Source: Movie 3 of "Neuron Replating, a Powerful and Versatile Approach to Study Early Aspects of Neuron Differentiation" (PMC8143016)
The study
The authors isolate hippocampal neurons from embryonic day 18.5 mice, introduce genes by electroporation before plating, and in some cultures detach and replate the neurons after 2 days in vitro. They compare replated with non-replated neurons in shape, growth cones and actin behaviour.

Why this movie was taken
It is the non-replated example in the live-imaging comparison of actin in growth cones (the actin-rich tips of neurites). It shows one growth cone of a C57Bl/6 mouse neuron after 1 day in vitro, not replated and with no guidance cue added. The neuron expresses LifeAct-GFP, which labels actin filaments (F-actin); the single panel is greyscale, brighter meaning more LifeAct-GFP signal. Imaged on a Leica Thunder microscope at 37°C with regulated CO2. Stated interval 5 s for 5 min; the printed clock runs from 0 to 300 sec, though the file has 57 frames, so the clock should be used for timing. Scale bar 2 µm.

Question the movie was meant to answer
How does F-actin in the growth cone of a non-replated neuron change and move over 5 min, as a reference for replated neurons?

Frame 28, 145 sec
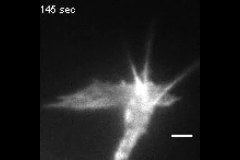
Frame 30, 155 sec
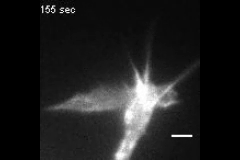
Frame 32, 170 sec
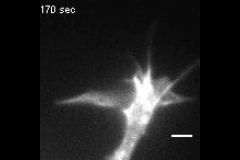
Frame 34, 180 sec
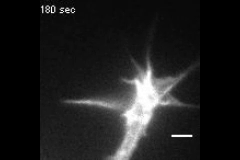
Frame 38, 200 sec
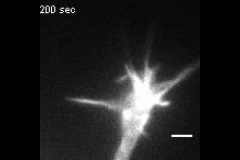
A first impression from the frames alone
The lobe collapses sideways into one dense strand instead of retracting along its length. Seen: from 155 to 190 sec the broad lobe narrows to a rod while its tip slips back by only a small fraction of its length. The forward margin sweeps onto a nearly stationary rear margin, and LifeAct signal concentrates along that line. Established: growth cone veils usually withdraw by retrograde flow and disassembly toward the core. Inference: the branched sheet zippers, or folds like a curtain, onto a pre-existing bundle. This would convert lamellipodium to a filopodium-like strand and conserve F-actin. It would also be a way of making a long filopodium without tip polymerisation over its full length.

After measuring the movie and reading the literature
Side lobe thins to a rod, losing material
In one growing nerve tip, a broad flap on its side narrowed to a thin rod in about 35 seconds, but nearly two thirds of its actin-label signal left the flap, so the sheet was not simply packed into the rod.

This concerns one event in one cell, and its mechanism cannot be tested here: there is no membrane, fascin or Arp2/3 label and no z-stack.

On one flank of the growth cone a broad lobe, longest near 145-150 s, becomes a thin rod by 190 s. That is real: width falls from 1.99 to 0.70 µm between 155 and 190 s, above noise and without saturation. Length shortens by 26%, so narrowing dominates but the tip is not still. Both margins converge; between 160 and 170 s, across a missing frame, the rear edge moves 0.76 µm while the front edge barely moves.

The proposed meaning, a sheet zippered or folded into a bundle with F-actin conserved, fails its own test. Lobe signal falls to 35% as area falls to 41%. Ridge brightness rises about 10%, and assumed gammas of 0.5-2.2 do not rescue conservation. A signal-conserving squeeze of the lobe would give a ridge of 387; the movie shows 132. The same sum stays steady while the finished rod swings, so the measure does detect conservation. Bleaching is not the cause: the five-region total stays within 3% as other regions brighten. LifeAct-GFP reports probe mass whether bound or free, so this shows probe leaving the lobe, not depolymerisation.

My reading (about 55%) is ordinary veil withdrawal leaving an actin-rich rib, which then retracts from its tip. A brighter rear band existed beforehand. Against this, that band weakens before collapse and its excess is far too small to be the rod; the right lobe slimmed without losing signal. The main rival (about 28%) is a poorly attached sheet turning edge-on or lifting partly out of focus: the rod swings sideways, and a later veil on this flank blurs as it fades. Growth-cone lamellipodia are known to lift while retracting (PMC4713067).

Repetition is weak: 1 of 3 other movies, and that cell dims overall. In this movie only 1 of 3 later lobes is a clear case.

The passages read in the paper do not describe the event, but Fig. 4E runs its kymograph line through this lobe. By eye, the streak beside its 'retrograde flow' arrow coincides with the rod crossing the line sideways at frames 38-39. This is a caution about one example, not the pooled value.

Bundles persisting after veil loss, and lateral folding, are already described in growth-cone collapse (PMC3705140). This is a small new case of a known kind.

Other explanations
(a) Sheet turning edge-on or lifting partly out of focus: about 28%. For: widefield system; margins converge; the rod swings about 0.6-0.9 µm sideways over frames 35-39 at x 80-70; curled loops on this flank at 0-40 s; the late left veil loses 44% of ROI signal while blurring and barely narrowing at first (42.7k to 23.9k), so defocus-like loss does occur here. Against: rotation alone should keep the line integral, and other regions brighten while the total is kept. No z-stack, so not excluded.
(b) Zippering or condensation conserving the signal (the first reader's): about 3%. Against: 59-65% loss, gamma test, squeeze prediction.
(c) Partial compaction onto a rib while most of the sheet leaves: about 12%. For: rod line integral (about 990) is about 1.3-1.5 times a 7-px strip of sheet at 92-112 grey (inference). Against: ridge brightens only 10%.
(d) Artefact (splice, drift, bleaching, scaling): about 2%. Background flat, total conserved; the missing 165 s frame only makes the change look more abrupt.

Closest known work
PMC3705140 (opened), nearest: LifeAct in NG108-15 growth cones. Collapses begin with lamellipodium degradation; 'actin bundles within filopodia persist even though the surrounding lamellipodium retracts'; 'fold collapse' adds lateral movement, merging and folding. Same: veil loss leaving bundles, sideways motion. Different: whole growth-cone collapse in a cell line, not one flank lobe in 35 s. What is left as new is only the setting and the signal budget of one lobe.
PMC4713067 (opened): DRG growth-cone lamellipodia lift up and ruffle while retracting; same as rival (a). No strand described in passages read.
PMC7296148 (opened): bundles in fibroblast lamellipodia drift and fuse like a zipper; bundle fusion, not sheet collapse.
PMC8960877 (opened): filopodia sweep and rotate, as the rod does.
PMC2034605 (opened): filopodia pivot; no sheet-to-rod event in passages read.
PMC2538570 (not opened; abstract opening): networks to bundles in vitro with fascin. Mongiu 2007 on veil motility was seen only as a citation and not found.

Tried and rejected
Conservation at two ROI limits: 35% and 41% left. Gamma sensitivity: no rescue. Conserved-squeeze control: predicted ridge 387, observed 132. Bleaching, drift and scaling: background and five-region total flat. Saturation: none in lobe or rod. Pre-existing rear excess as the whole rod: too small. Other lobes in this movie as repeats: right lobe keeps its signal, late lobe fades and blurs. Movie 4 as a clean repeat: its core dims too. Movies 1-2: FRAP. Not run: internal texture flow.

